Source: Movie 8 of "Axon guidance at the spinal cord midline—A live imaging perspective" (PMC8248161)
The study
The authors culture intact spinal cords from chicken embryos (dissected at stage HH22, one day after in ovo electroporation) and film single dI1 commissural axons as they navigate the floor plate, their intermediate target at the ventral midline.

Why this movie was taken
It is one of several close-up examples (Movies 6 to 8) used to describe growth cone shape at the floor-plate exit site. No gene is perturbed. dI1 neurons express membrane-bound (farnesylated) tdTomato under the Math1 enhancer, shown as dark signal on a light background. Single panel; rostral is up. The dashed line marks the floor-plate boundary at the exit site; the black arrowhead marks the growth cone being followed. The frames are probably projections of spinning-disk z-stacks (20x objective likely, not stated for this movie). The printed clock runs from 2.25 to 4.00 h, consistent with the study's usual interval of 15 min. Scale bar 10 µm.

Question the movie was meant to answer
What do the shape, protrusions and growth direction of a single dI1 growth cone do over time around the floor-plate exit site?

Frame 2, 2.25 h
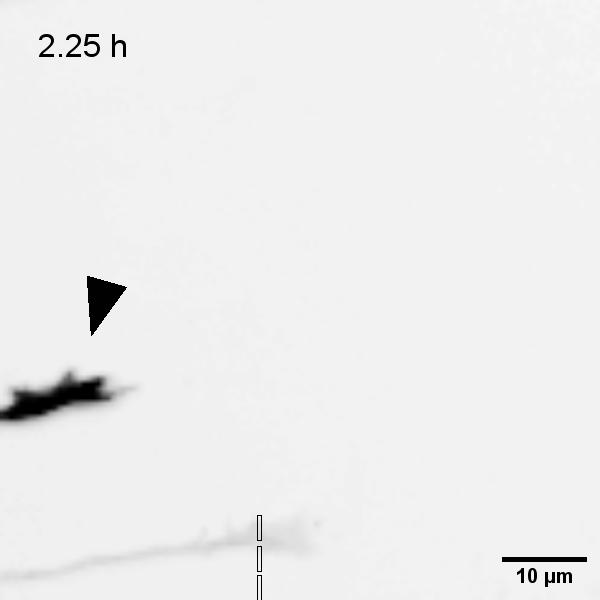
The system is a dI1 commissural neuron steering its axon across the floor plate, the strip of glia-like cells at the ventral midline of the chick spinal cord. From other work, floor-plate cells first attract these axons (netrin-1, Shh), and contactin-2 binding to NrCAM supports their entry. As the axons cross, Robo1 reaches the growth cone surface and makes them sensitive to repellent Slits. At the contralateral border an attractive Wnt gradient and a repulsive Shh gradient turn them rostrally [PMC10617602]. The growth cone reads these cues with actin-based filopodia and lamellipodia, while microtubules consolidate the chosen path. Farnesylated tdTomato labels its plasma membrane, so the outline reports shape and protrusions, not the signalling behind them. With no gene perturbed, the movie asks how this shape and heading change at the exit.

The followed growth cone was not yet in view at 2.00 h and has grown at least 13 µm in 15 min (above 50 µm/h), but its main body is still roughly 17 µm short of the exit boundary. It is slender and elongated along its path, bearing short side spikes and one thin filopodium pointing toward the exit, as expected of a growth cone advancing in one direction. A second, weakly labelled axon has meanwhile crossed the boundary and changed form. At 2.00 h its growth cone was slender and pointed, still inside the floor plate; now, about 10 µm farther on, its tip splays into a broader fan just beyond the border. Growth cones perhaps widen to sample cues there.

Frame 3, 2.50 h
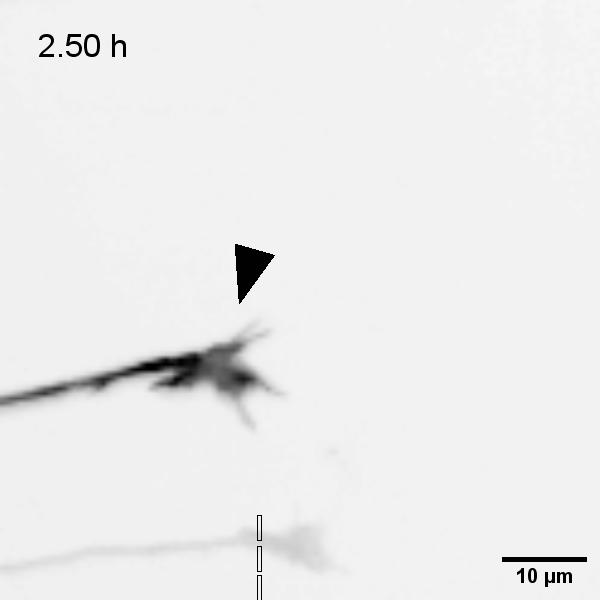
The growth cone has crossed the rest of the floor plate and switched from streamlined advance to broad exploration at the exit. Its front moved roughly 17 µm in 15 min, about 70 µm/h on average, and now lies about level with the exit boundary, assuming that border runs straight rostrally. A slim axon shaft extends behind it, as expected when microtubules consolidate the path just taken.

The leading end has splayed into a fan roughly twice its earlier width. Thin filopodia point rostrally, forward and caudally, so it has not chosen a direction. The fan's weaker membrane signal suggests a thin, flattened sheet, probably Rac-driven lamellipodial actin. Contact with border cues or a new substrate could trigger this spreading. A backward-pointing process on the caudal side may be a side protrusion left behind as the front advanced.

The neighbouring axon's fan gained only a few micrometres beyond the border, suggesting that growth cones slow there while they sample cues.

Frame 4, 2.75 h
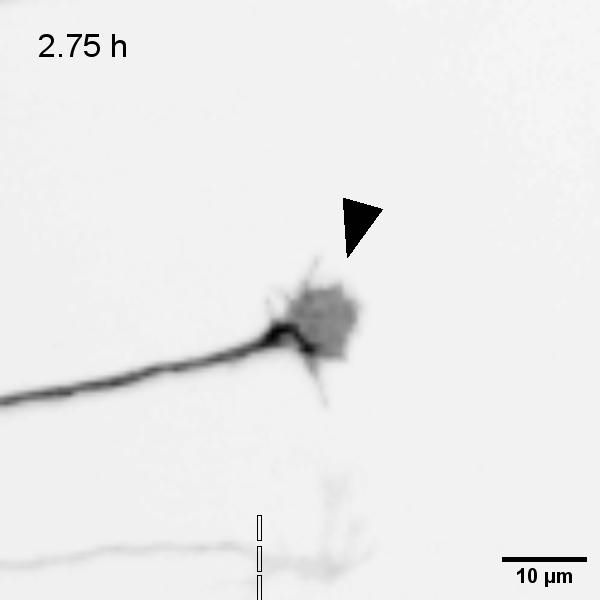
The growth cone has left the floor plate and flattened into a broad lamellipodial sheet, now lying wholly beyond the exit boundary. Its front advanced about 12 µm in 15 min (near 47 µm/h), slower than in the previous interval. The splayed, finger-tipped fan has become a nearly continuous, evenly labelled sheet about 8 µm across, suggesting that branched actin now dominates its front, perhaps on a more permissive or differently adhesive substrate.

Longer filopodia survive mainly at the rear and sides, pointing both rostrally and caudally, so sampling continues along the axis of the coming turn. The sheet sits slightly rostral of the shaft's end, too weak a bias to call a turn. At its base, strongly labelled membrane bends caudally toward a filopodium; this could be a thicker central domain or a folded edge.

The backward process has gone and the shaft is smooth, consistent with consolidation. The neighbour's fan has resolved into thin processes, one reaching roughly 10 µm rostrally, perhaps an early rostral probe.

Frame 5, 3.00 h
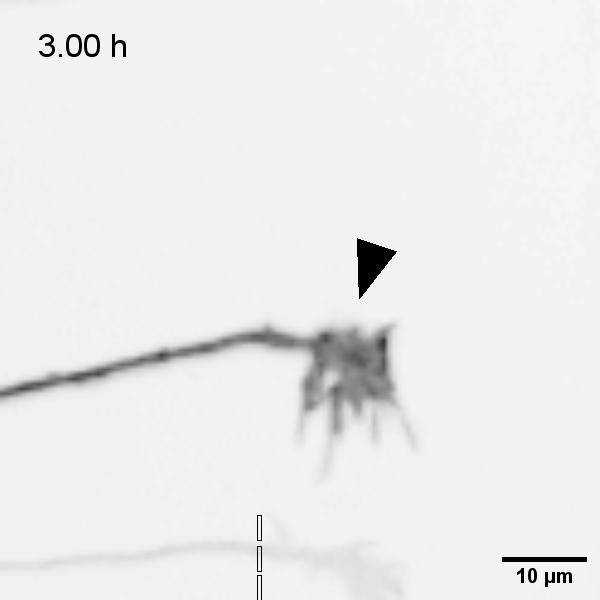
The growth cone is now exploring mainly caudally, opposite to the rostral turn expected of dI1 axons, while its forward advance slows. Its front gained only about 4 µm in 15 min (near 16 µm/h). The even sheet has broken up into a comb of thick fingers and filopodia reaching up to about 10 µm caudally, probably because lamellipodial actin has retracted between bundled filaments. The rostral filopodia have gone and that edge has drawn back about 5 µm, so the slight rostral bias noted earlier was transient. The shaft shows no matching caudal shift, which argues against tissue drift.

The shaft has lengthened along the strongly labelled bend seen at the sheet's base, favouring a consolidating core over a folded edge.

The neighbour has also lost its rostral process and spread a faint fan forward and caudally. Both cells may be sampling widely before choosing, or sharing a local cue; neither has committed to a caudal turn.

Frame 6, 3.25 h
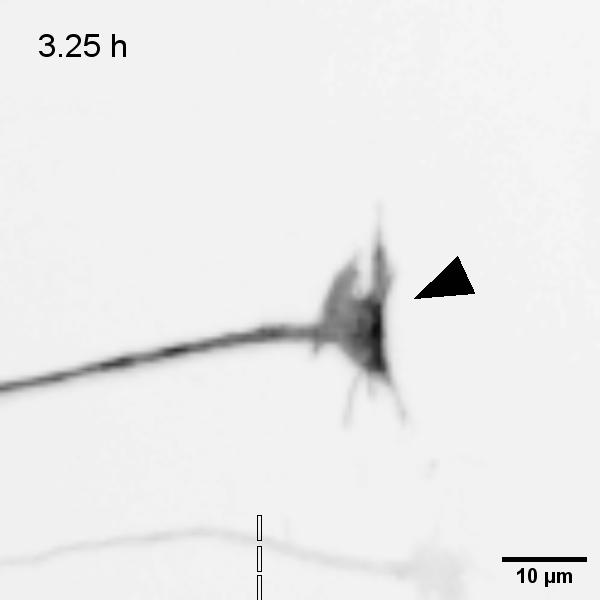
The growth cone has swung its protrusive activity from caudal to rostral, the first strong sign of the expected turn, while its forward advance has stalled. The caudal comb has collapsed to two main filopodia about 6 µm long, and the caudal edge of the body has drawn back about 3 µm. Rostrally, a tapering sheet and a spike ending in a fine filopodium now extend, the spike about 11 µm from the body. The shaft shifted rostrally by only about 1 µm, so drift cannot explain this. The caudal bias has therefore weakened; actin assembly is probably now favoured rostrally, as Wnt or Shh guidance would predict, but surviving caudal filopodia mean the turn is not yet settled.

The outer front has become a strongly labelled, nearly straight edge along the rostrocaudal axis, grown from a short dense patch at the same place 15 min ago. Membrane may be piled up or folded there, perhaps pressed against a boundary or longitudinal fibres. The shaft has straightened, suggesting traction.

The neighbour's fan advanced about 7 µm and now reaches about 9 µm farther out than this edge, arguing against a common stopping distance.

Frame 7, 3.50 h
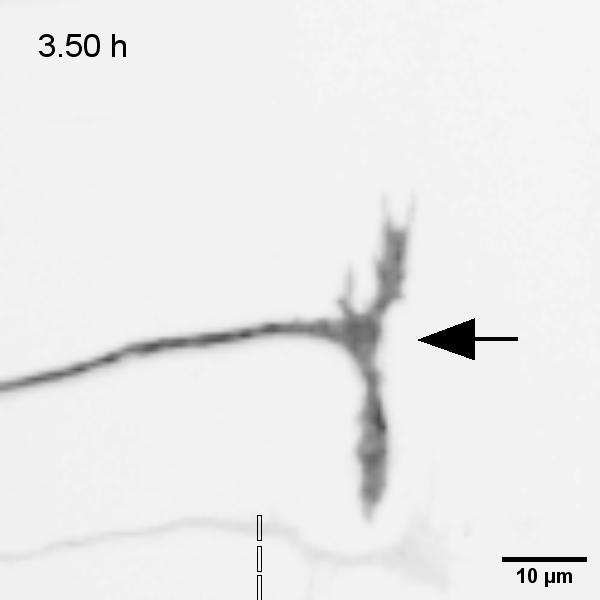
The growth cone has split into two opposing arms, one rostral and one caudal, so it is now testing both directions with whole lobes rather than filopodia alone. The broad body has narrowed to a small hub at the end of the shaft, and its dense outer edge has gone, suggesting that its membrane was redistributed into the arms. The caudal body edge advanced about 16 µm in 15 min (near 65 µm/h), close to the earlier crossing speed, so caudal growth has resumed strongly. Rostrally, the tip gained only 1 to 2 µm, but the spike filled out into an arm about 3 µm wide with two filopodia. The tapering rostral sheet beside it has shrunk to a short process on the hub.

The caudal arm runs along the line of the former straight edge, but the rostral arm leans about 2 µm outside it and the neighbour's fan lies about 7 µm farther out. A longitudinal track or boundary might guide the arms, but no continuous barrier to outward growth is shown. Actin assembly probably now dominates at both ends, with the hub stalled; whether microtubules have entered either arm is unknown. The caudal arm is longer, but its blunt tip shows few filopodia, so length alone does not predict the winner. In another recording of this study, a dI1 growth cone split in the same transient way while still inside the floor plate, so splitting is not unique to the exit.

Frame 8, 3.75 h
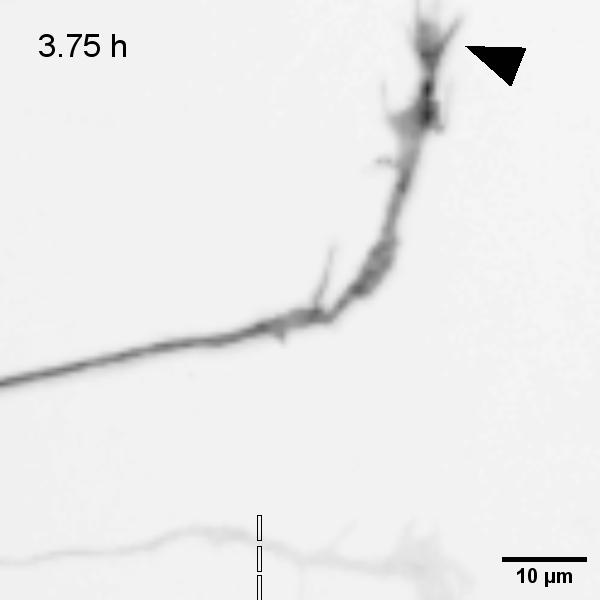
The growth cone has resolved the two-way test in favour of the rostral turn expected of dI1 axons. The caudal arm, nearly 20 µm long, has retracted completely, while the rostral arm has become the leading axon. Its main tip advanced about 24 µm in 15 min (near 98 µm/h), faster than the earlier crossing, and its filopodia reach the edge of the view.

The former arm has narrowed into a shaft behind an elongated growth cone, suggesting that microtubules entered and stabilised this side while the caudal arm lost actin and adhesive support. Membrane from the lost arm may have fed the advance; swellings flanking the bend could be material still being redistributed. The hub has vanished and the bend now lies about 4 µm closer to the floor plate, cutting the corner, as expected if axonal tension pulled it in once the caudal anchorage released.

A rostral-pointing filopodium persists at the bend. The neighbour, only slightly changed, has not turned, so the decision was not simultaneous.

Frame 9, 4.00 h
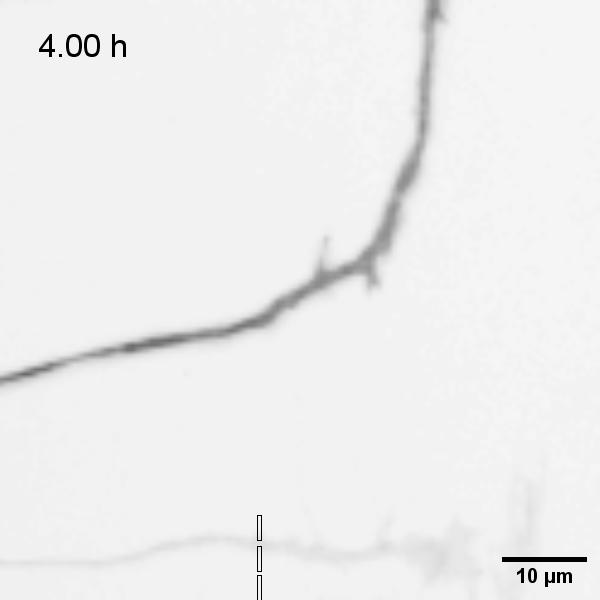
The neuron has consolidated its rostral turn: the growth cone has advanced out of view, leaving a slim axon shaft where it sat 15 min ago. Its final speed is therefore unknown. The earlier sheets and most side filopodia have gone, and the swellings beside the bend have thinned, supporting the idea that leftover membrane was being redistributed. Microtubule bundling probably stabilises this new segment.

The sharp kink has relaxed into a gentler curve. The shaft near it has shifted about 5 µm rostrally but barely moved within the floor plate, so drift is unlikely; traction from the departing growth cone probably pulled the corner straighter. A short caudal spike now hangs from the bend toward the swelling's former position, perhaps a retraction fibre or a new filopodium. The older rostral filopodium has shortened, and no second arm has regrown.

The neighbour's fan has edged outward. A faint rostrocaudal process lies beyond it, but its connection is unclear, so its turn remains unproven.

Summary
A dI1 commissural neuron steers by extending actin-rich protrusions in several directions, then consolidating one as axon. From other work, floor-plate cues drive entry and expulsion, and Wnt and Shh gradients direct the rostral turn [PMC10617602]; only the growth cone's membrane is visible here. At 2.25 h the growth cone was slender and advancing inside the floor plate. By 2.50 h it had reached the exit boundary and fanned out, and by 2.75 h it lay beyond it as a broad sheet. Forward progress then slowed while protrusions favoured the caudal side (3.00 h), then the rostral side (3.25 h). At 3.50 h it split into opposing rostral and caudal arms. By 3.75 h the caudal arm had retracted and the rostral arm had advanced about 24 µm. At 4.00 h a slim, gently curved shaft remained, the growth cone having left the view rostrally. Microtubules probably stabilised the winning arm as the caudal arm lost support.

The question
The growth cone changes from a slender form in the floor plate to a broad, exploratory form at and beyond the exit, then to an elongated form once it turns rostrally. Its filopodia probe rostrally and caudally, and it tests both directions with whole arms before choosing. The movie answers this clearly for this cell: 2.25 h shows the slender form, 2.50 and 2.75 h the enlargement, 3.00 and 3.25 h the alternating bias, 3.50 h the split, and 3.75 and 4.00 h the rostral choice and consolidation. The neighbour repeats the first step, going from slender at 2.00 h to a fan beyond the border at 2.25 h, and the companion Movies 6 and 7 show the same enlargement before a rostral turn. The answer for dI1 neurons generally is still partial: the neighbour shows no clear turn, the growth cones followed in Movies 6 and 7 show no comparably long caudal arm, and 15 min intervals miss faster protrusion dynamics.

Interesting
First, the caudal arm was the longer one at 3.50 h, yet vanished within 15 min. Arm size may therefore not determine the choice; selective microtubule stabilisation, which can steer growth cones in culture [PMC4485311], might. I am sure of the reversal, unsure of the mechanism. Filming EB3 comets with membrane every minute, with local microtubule destabilisation, would test it.

Second, the growth cone formed a dense, straight outer edge at 3.25 h, and the caudal arm later followed that line. Longitudinal axons or a matrix boundary could guide it. Confidence is low, since the rostral arm leaned outside the line, its growth cone then moved several micrometres farther out, and the neighbour reached beyond it too. Co-labelling laminin and longitudinal axons, then disrupting adhesion, would test it.

Third, the rostral arm surged (near 98 µm/h) as the caudal arm retracted, and the bend cut its corner. Released membrane could feed growth, and lost anchorage could let tension straighten the shaft; sibling branches elsewhere also show growth of one with retraction of the other, perhaps through competition for tubulin [PMC3911915]. The timing is clear but causality is uncertain: a growth cone in Movie 7 advanced rostrally at 77 µm/h or more with no large caudal arm to lose, so fast growth after the turn does not need one. Laser-severing one arm while tracking membrane and shaft recoil would separate these effects.

